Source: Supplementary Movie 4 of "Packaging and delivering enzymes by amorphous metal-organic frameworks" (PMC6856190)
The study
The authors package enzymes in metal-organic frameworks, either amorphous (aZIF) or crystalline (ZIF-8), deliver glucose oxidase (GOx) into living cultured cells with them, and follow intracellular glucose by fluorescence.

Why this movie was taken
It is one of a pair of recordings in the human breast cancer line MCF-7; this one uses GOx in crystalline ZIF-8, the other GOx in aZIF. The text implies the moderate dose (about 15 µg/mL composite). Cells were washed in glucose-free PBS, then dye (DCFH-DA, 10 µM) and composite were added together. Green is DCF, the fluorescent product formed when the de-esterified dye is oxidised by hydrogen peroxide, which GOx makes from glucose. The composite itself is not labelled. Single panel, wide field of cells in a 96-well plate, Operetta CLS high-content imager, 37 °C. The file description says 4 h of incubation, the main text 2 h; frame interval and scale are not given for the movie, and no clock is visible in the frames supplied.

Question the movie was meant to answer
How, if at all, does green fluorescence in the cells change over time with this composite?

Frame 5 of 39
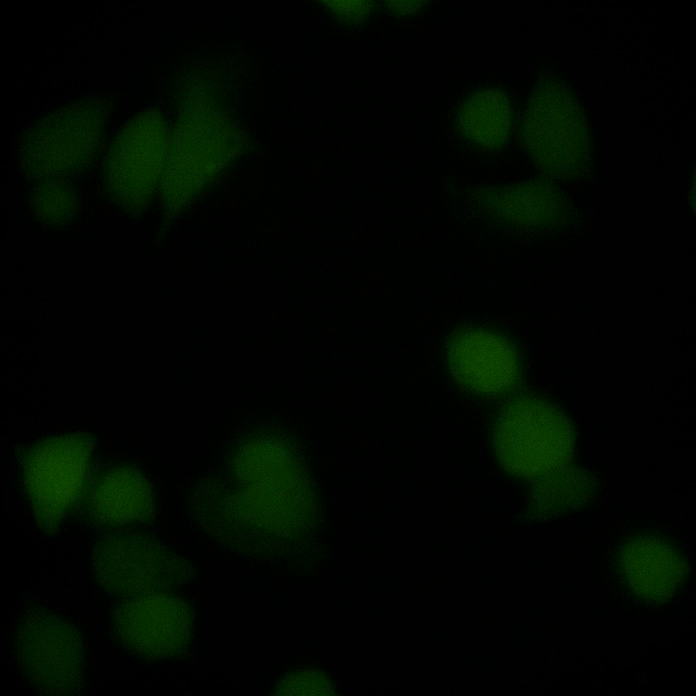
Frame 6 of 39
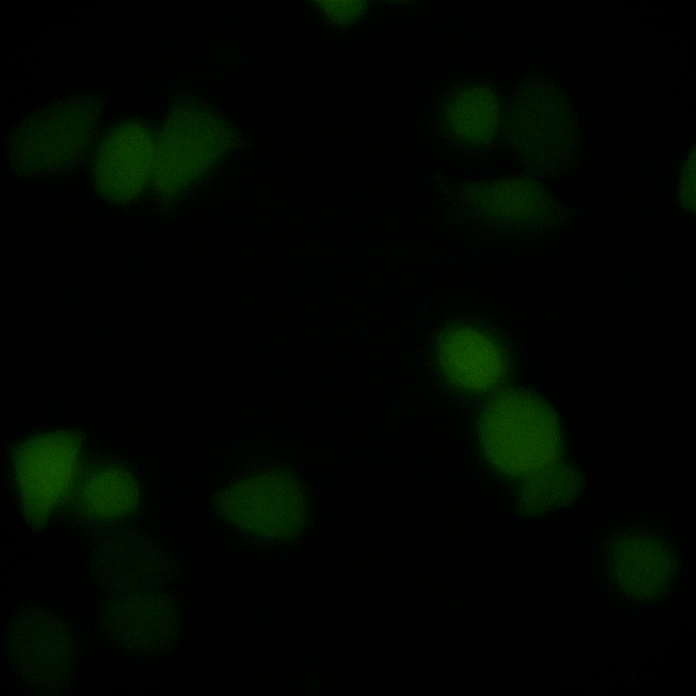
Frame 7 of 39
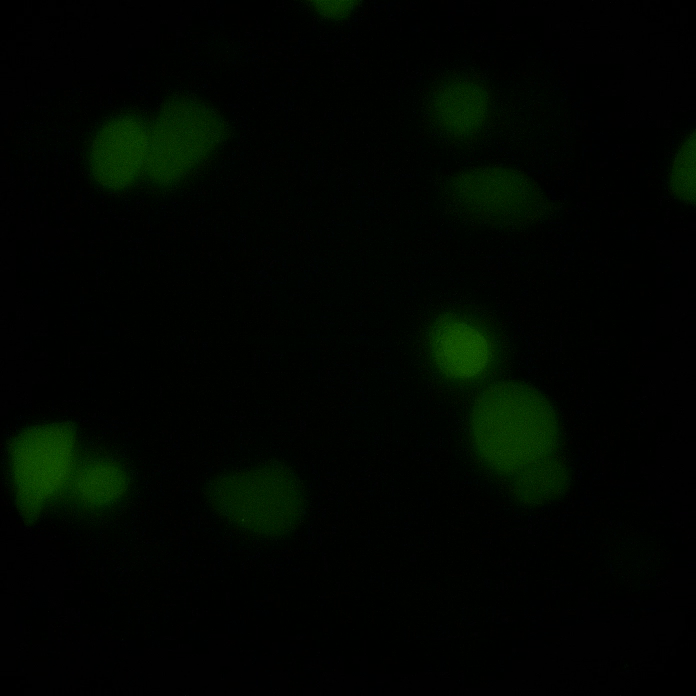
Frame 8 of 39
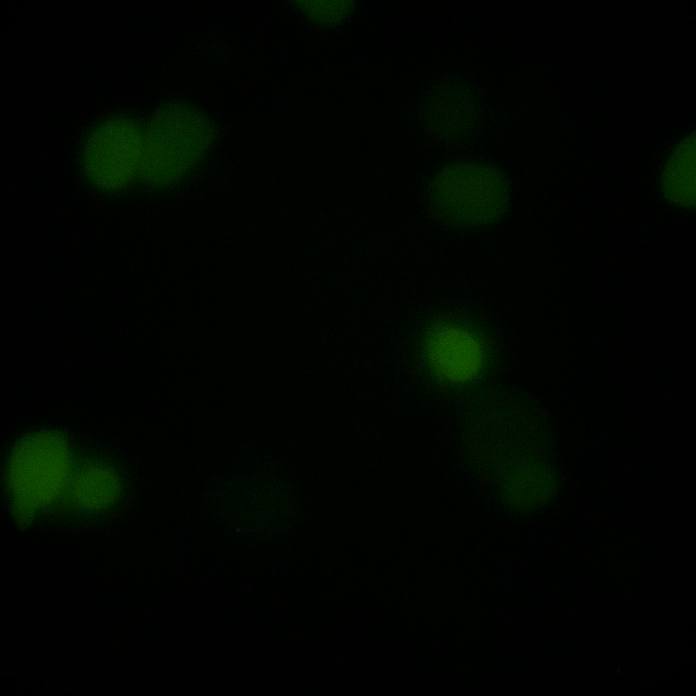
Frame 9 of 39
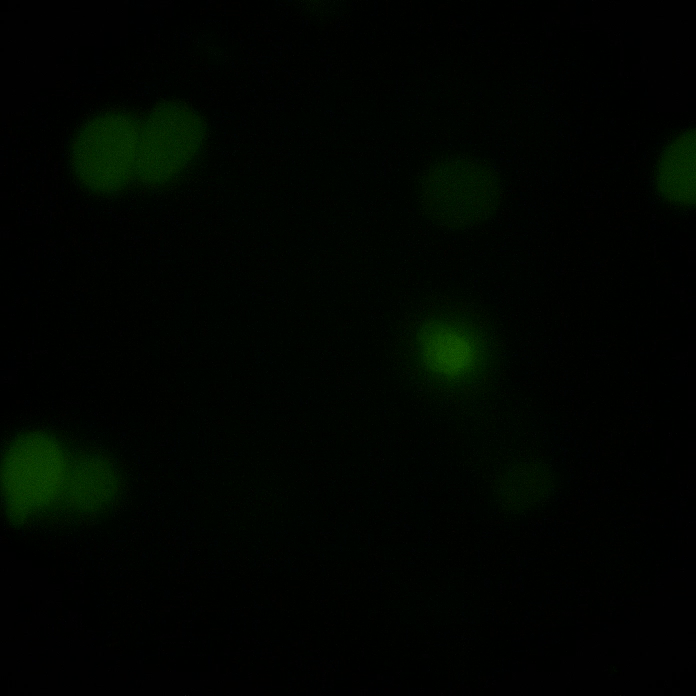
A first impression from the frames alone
Touching MCF-7 cells empty of DCF one at a time and abruptly, within a narrow common window. Frames: after a shared rise, nearly every cell loses most of its DCF between frames 5 and 11, often within one interval and leaving a ghost in place. Touching cells do not go together: the large middle cell of the chain empties at frame 8 while its small lower neighbour holds until frame 9 and its compact upper neighbour stays bright. No clear wave crosses the field. Established: bleaching or uniform export should dim neighbours in parallel. Inference: each cell crosses its own permeability threshold after a stress that builds on a common clock (PBS, light, zinc or peroxide). The background predicts a GOx-linked signal, not a staggered collapse, and the collapse makes late low DCF unreadable as enzyme inactivity.

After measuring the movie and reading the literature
Dye-filled cancer cells empty abruptly, not together
In one movie of breast cancer cells given an enzyme packed in crystalline ZIF-8, 15 of 17 tracked cells turned green and then lost almost all the dye over about one to three frames at differing moments, which probably means leaking membranes, although no test of membrane damage was made.

What cannot be shown comes first. No membrane probe, second dye, dye-only well, empty ZIF-8 or zinc control exists for this movie, so cause and mechanism stay untested.

What is seen is firm for this field. MCF-7 cells given GOx in crystalline ZIF-8 turn green, then 15 of 17 tracked cells lose nearly all their dye. Half-loss falls between frames 5.9 and 9.7, while each cell takes about 1.3 frames to go from 80% to 20%. Fig. 3b's labels put this at roughly 25-45 min. A few untracked cells vanish slightly earlier.

It is not defocus or bleaching. The middle chain cell keeps its outline while its integrated light falls tenfold in two frames, and another cell stays nearly steady over frames 11-20 under the same light. Touching cells differ by one frame or more in 6 of 9 close pairs, but 3 pairs go together, and neighbours are no more alike than chance. The original claim about neighbours is therefore too strong.

Of nine collapsing cells measured, five become larger than before as they empty, one going from spindle to disc; four do not. Swelling with rapid loss of a cytosolic fluorophore is known in lytic macrophages. Membrane failure is my best reading, about 70%. An oxidant burst destroying the dye, proposed for CellROX, is the main rival.

The composite is the likelier driver than PBS or light. None of 18 sampled spots in the GOx-aZIF movie falls by more than 29% in one interval, though that sample was chosen at frame 13 and some cells are saturated. The published ZIF-8 mean peaks earlier with dose, about 70, 25 and 12 min. But the aZIF mean also peaks earlier with dose, and dose changes enzyme, zinc and particles together. Background glow rises more with aZIF than with ZIF-8, so it does not prove leak.

The source paper plots the averaged dip and shows the empty field, attributes the low signal to low activity and calls the method non-damaging. Its curves are means over tracked cells. By the last frame the field mean here is no higher than the cell-free background, so late low DCF cannot be read as inactive enzyme.

The nearest opened paper already shows sudden, staggered loss of a ROS dye per cell after nanoparticles; DCF leakage and ZIF-8 toxicity are also known. What remains new is this material, the timescale and the contrast with aZIF, one field each: a new case of a known kind and a caution about the assay.

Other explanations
1. Bleaching: H stays 24-29 units over frames 11-20 and 20 at frame 30, while 15 other cells lose most dye in one to two frames (9, 20). <3%. H itself falls from 37 to 25 over frames 8-12, slowly.
2. Focus or drift: field shifts left early and A blurs (edge 10.5 to 18 px), but integrated B falls tenfold with edge unchanged (21, 37). <5%; raw z-stacks not available.
3. Detachment: ghosts fade in place (10, 39). About 5%.
4. Transporter export or passive leak: PMC8147027 finds about 50% DCF efflux by 20 min in hepatocyte lines (29). Fits slow aZIF fading, poorly fits staggered abrupt loss. About 8%.
5. Oxidative burst destroying the dye: PMC6345847 reads abrupt CellROX loss so (35). About 15%; not excluded by anything measured here.
6. PBS or light alone: aZIF cells under the same protocol do not show it; no dye-only control. About 5%, possible as sensitiser.
7. Authors' low GOx-ZIF-8 activity: may explain the low rise, not the abrupt fall.
(4-6 overlap as contributors.)

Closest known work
Nearest, opened: PMC6345847 (35). After nanoparticles, single cells show ROS dye (CellROX) rising then breaking down suddenly at differing times. Same pattern. Differs: polystyrene particles, A549/Huh7, 30 h imaging, attributed to oxidative burst. What is left as new: the pattern with DCF and GOx-ZIF-8 in MCF-7 within tens of minutes, absent from sampled aZIF cells, and its consequence for reading this assay.
PMC5682879 (opened, 38): pyroptotic macrophages swell and rapidly lose cytosolic fluorophore. Differs: inflammasome, protein fluorophores, Sytox Blue.
PMC8147027 (opened, 29): DCF poorly retained by hepatocyte lines. Population efflux, not abrupt.
PMC10384305 (opened, 36): ZIF-8-based particles and zinc toxic to MCF-7 and other lines, MTT at 24-72 h; no single-cell timing.
Abstracts only: PMC13165302, PMC8899015, PMC13725651 (19, 25).

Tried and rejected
Wave or neighbour coupling: none detected (p=0.34; rho with distance -0.02; x 0.08; y -0.41, p=0.12; n=15) (20). Brighter cells later: rho 0.47, p=0.08, not established; it runs against a simple idea that more oxidised cells fail first (20). Swelling as a universal step: fails, 5 of 9 (37). Background rise as proof of leak: fails, it is larger in movie 3 (21). Whole-frame display rescaling: rejected, cells in the same frame go opposite ways (9). The near-duplicate frame 39 (difference 0.3) lies outside the window. Dye mass balance not attempted: 8-bit images, unknown well volume.

